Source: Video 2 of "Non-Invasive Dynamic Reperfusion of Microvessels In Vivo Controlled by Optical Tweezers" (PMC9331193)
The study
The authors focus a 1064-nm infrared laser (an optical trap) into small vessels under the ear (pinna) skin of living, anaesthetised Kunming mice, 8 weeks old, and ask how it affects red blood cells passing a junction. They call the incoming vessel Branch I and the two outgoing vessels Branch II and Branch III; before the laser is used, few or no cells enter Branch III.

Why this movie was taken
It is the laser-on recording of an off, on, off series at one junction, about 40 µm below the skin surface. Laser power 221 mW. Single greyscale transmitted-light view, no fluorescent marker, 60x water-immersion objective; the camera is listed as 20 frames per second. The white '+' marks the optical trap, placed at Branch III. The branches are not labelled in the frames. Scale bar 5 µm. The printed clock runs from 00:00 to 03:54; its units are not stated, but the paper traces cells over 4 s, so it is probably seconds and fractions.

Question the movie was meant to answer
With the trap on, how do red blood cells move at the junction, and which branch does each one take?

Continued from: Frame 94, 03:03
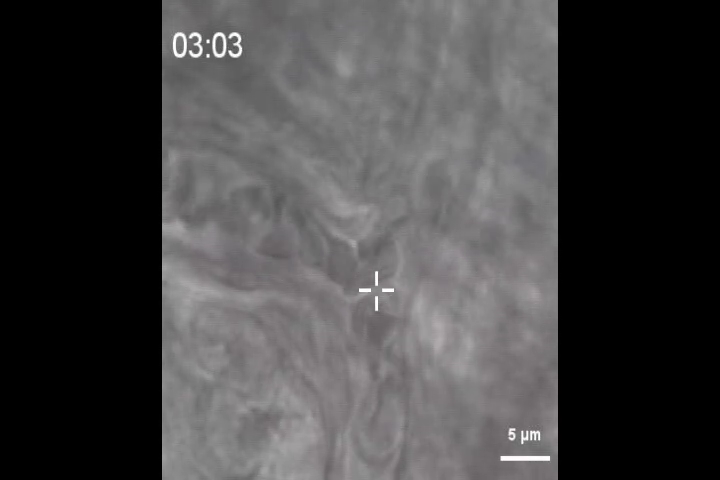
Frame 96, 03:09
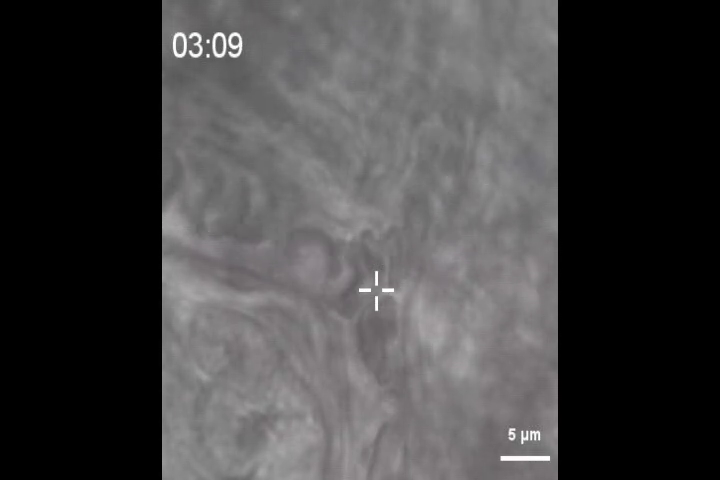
The junction briefly crowds as Branch I's cluster unpacks, and the cells stack across the fork before flow draws some away. By 03:06 three narrow profiles stand side by side, one directly above the focus. The rounded cell from 03:03 is probably the upstream one, squeezed slim but barely advanced. By 03:09 the stack has become thin, wavy profiles with upper ends toward Branch II, and another elongated cell lies just inside that vessel, so at least one probably left that way.

In Branch III, the body below the focus lengthens by 03:06, perhaps having gained a cell, then holds its tip about 9 µm downstream while the slender leader moves on roughly 3 µm. This again suggests delay near the trap. The broad loop is gone by 03:06, with a slender profile in its place: one cell turning edge-on, or a replacement.

Branch I delivers a round, pale-centred cell, probably a biconcave red cell seen face-on. Ahead of it, a crescent's tip reaches the near side of the focus, a path that has often led into Branch III.

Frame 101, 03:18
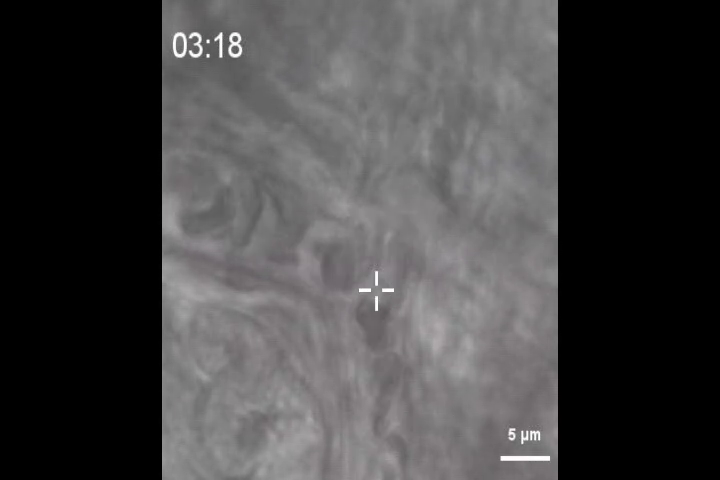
The trap region takes up one more red cell, then keeps the rearmost one while its neighbour leaves. As expected, the crescent disappears from the near side of the focus by 03:12 and the body below broadens to about 5 µm, so it probably entered Branch III. By 03:15 that crowded body has sorted into cells in file. The upper cell then stays within about 1 µm of its place through 03:18, while the one ahead becomes slender and its tip advances roughly 4 µm. Unequal movement in the same stream supports optical holding near the focus, although wall contact could contribute.

The pale-centred cell bends into a hook by 03:12 and is probably the cap above the focus at 03:15. By 03:18 the cap is gone and faint profiles occupy Branch II's mouth, its likely route. Another cell, deeper in Branch II, stretches and fades.

Branch I's cluster releases a rounded cell, now just upstream of the focus and undecided, with tightly folded cells behind.

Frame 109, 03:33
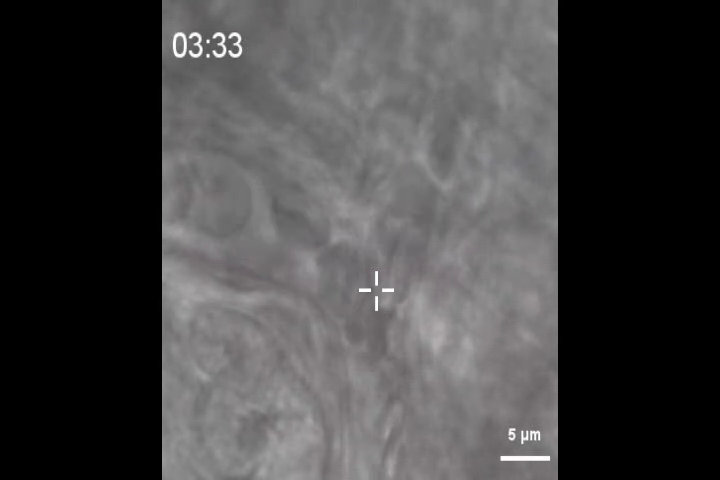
The trap now shows its steadiest apparent hold on a single red cell, while the junction sends its next cells past it. The cell just below the focus moves less than 0.5 µm from 03:18 to 03:30, about 0.2 s, whereas the slender cell ahead slides roughly 4 µm down Branch III (about 20 µm/s) and the gap between them widens. This supports optical holding, although wall contact or slower flow near the fork could still contribute.

The rounded cell undecided at 03:18 narrows above the focus by 03:21, then appears to shift toward Branch II. Narrow profiles linger in that mouth until 03:30; by 03:33 a rounded cell lies about 11 µm inside Branch II, with a teardrop farther along. The first is probably this cell, briefly delayed before flow took it.

A later cell stands narrow beside the focus at 03:27 and reaches down its near side by 03:30. By 03:33 the body below the trap has two side-by-side lobes, so this cell has probably entered Branch III along the near wall, joining the held one without displacing it far. A rounded cell waits upstream, undecided, and Branch I brings a broad one, perhaps seen face-on.

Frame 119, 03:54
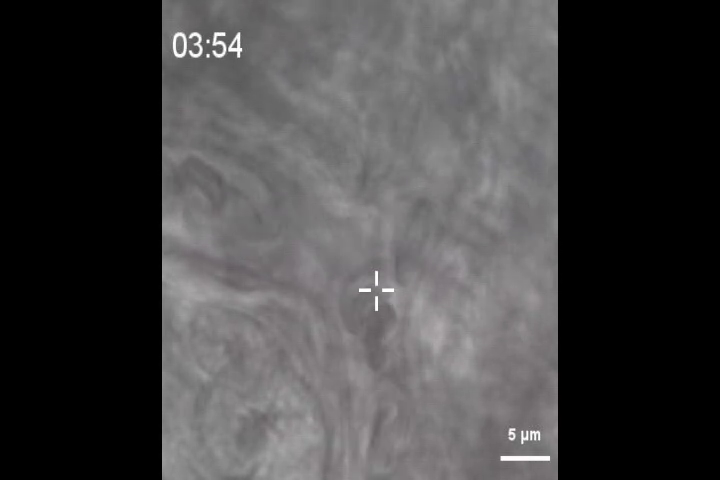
The junction ends the recording still dividing red cells between both outlets, with one more entering Branch III. By 03:39 the body below the focus has broadened to about 5–6 µm, probably because the rounded cell waiting upstream joined it, while another cell lies flat just above the trap. Flow draws that cell into a slender profile by 03:42, and by 03:45 it is probably one of two elongated cells inside Branch II.

The crowded body then sorts again: one dark cell keeps its upper end within 1–2 µm of the focus and tapers through 03:51, while looped cells ahead drift several micrometres downstream. At 03:51 two cells part, and by 03:54 the rounded one has moved around the near side onto the held cell, as the slender one stays in Branch II's mouth.

The trap thus appears to recruit and delay cells in Branch III without capturing all of them. Entry path and crowding probably contribute, and attributing the entry to the laser requires the off recordings.

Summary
Red cells reach this capillary fork through Branch I, and soft membranes let them fold into teardrops and tight clusters. In other microvascular networks, branches with more flow tend to claim more cells (PMC5114676), and Branch II (identified by geometry) seems faster here: at 01:06–01:12, about 0.1 s, a cell in it moves about 8 µm while the file in Branch III advances about 4 µm.

With the trap on, cells occupy Branch III from 00:00 and keep joining it, among them a teardrop by 00:51 and others by 00:39, 01:12, 01:48, 02:24, 03:03, 03:12 and 03:33, with one entering at 03:54. Overlap hides most crossings. Between arrivals, the rearmost cell often stays just below the focus with a tapered tail while leaders drift away (01:30–01:36, 03:18–03:30), as expected if optical pull resists plasma drag. The whole recording lasts about 4 s, so these holds last only 0.1–0.3 s: by 01:51 newcomers had probably replaced the held cell. Other cells pass or touch the focus and still enter Branch II (00:39–00:45, 00:57, 01:15). Recruitment and delay therefore fit better than permanent capture.

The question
With the trap on, red cells from Branch I divide between both outlets. Many go to Branch III, usually along the near side of the focus, and pause below it before moving slowly downstream (00:45–00:51, 01:06–01:12, 02:57–03:03, 03:54). Others go to Branch II, usually past the far or upper side, and leave faster (00:45, 01:12, 03:03). Pairs parting at 01:06, 02:45 and 02:57 show the choice best. An exact count is not possible, because cells overlap at the focus and some routes are inferred.

The matching off recordings support a laser effect. In both, Branches I and II carry cells much as here, but Branch III carries only a few isolated, mostly faint cells; the brightness variation caused by passing cells there is 7.5 with the trap on, 3.1 before and 2.1 after, against about 1.4–1.8 in cell-free tissue. Holding is less certain. With the laser off, one cell entering Branch III also crept at first, at about 7 µm/s, before drifting on at about 16 µm/s, so slow flow near the fork explains part of the delay. The cell held at 03:18–03:30 moved less than that drift would carry it.

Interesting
First, a cell's side of approach seems to predict its outlet. Position in Branch I may set the choice, with the trap shifting the dividing line. I am moderately sure, since the trap itself could steer cells to one side. Tracking upstream positions with the laser off, on and moved sideways would test this.

Second, held cells may be released by newcomers, as around 01:39–01:54. Pushing or shared optical pull could do this, making the trap an exchange site. Confidence is low to moderate because outlines merge. Sparse fluorescent labelling of red cells, with hold time compared against arrivals and laser power, would help.

Third, Branch I delivers folded clusters even when the fork is clear (01:36), and cells also arrive side by side with the laser off, so packing probably starts upstream through slower leading cells, a narrowing or reversible aggregation. I am fairly sure of the clustering, unsure of its cause. Red cells are also known to linger at fork apices without any laser (PMC13351919), so some delay at the fork is expected. Imaging farther upstream, with plasma and endothelial labels, could separate these.

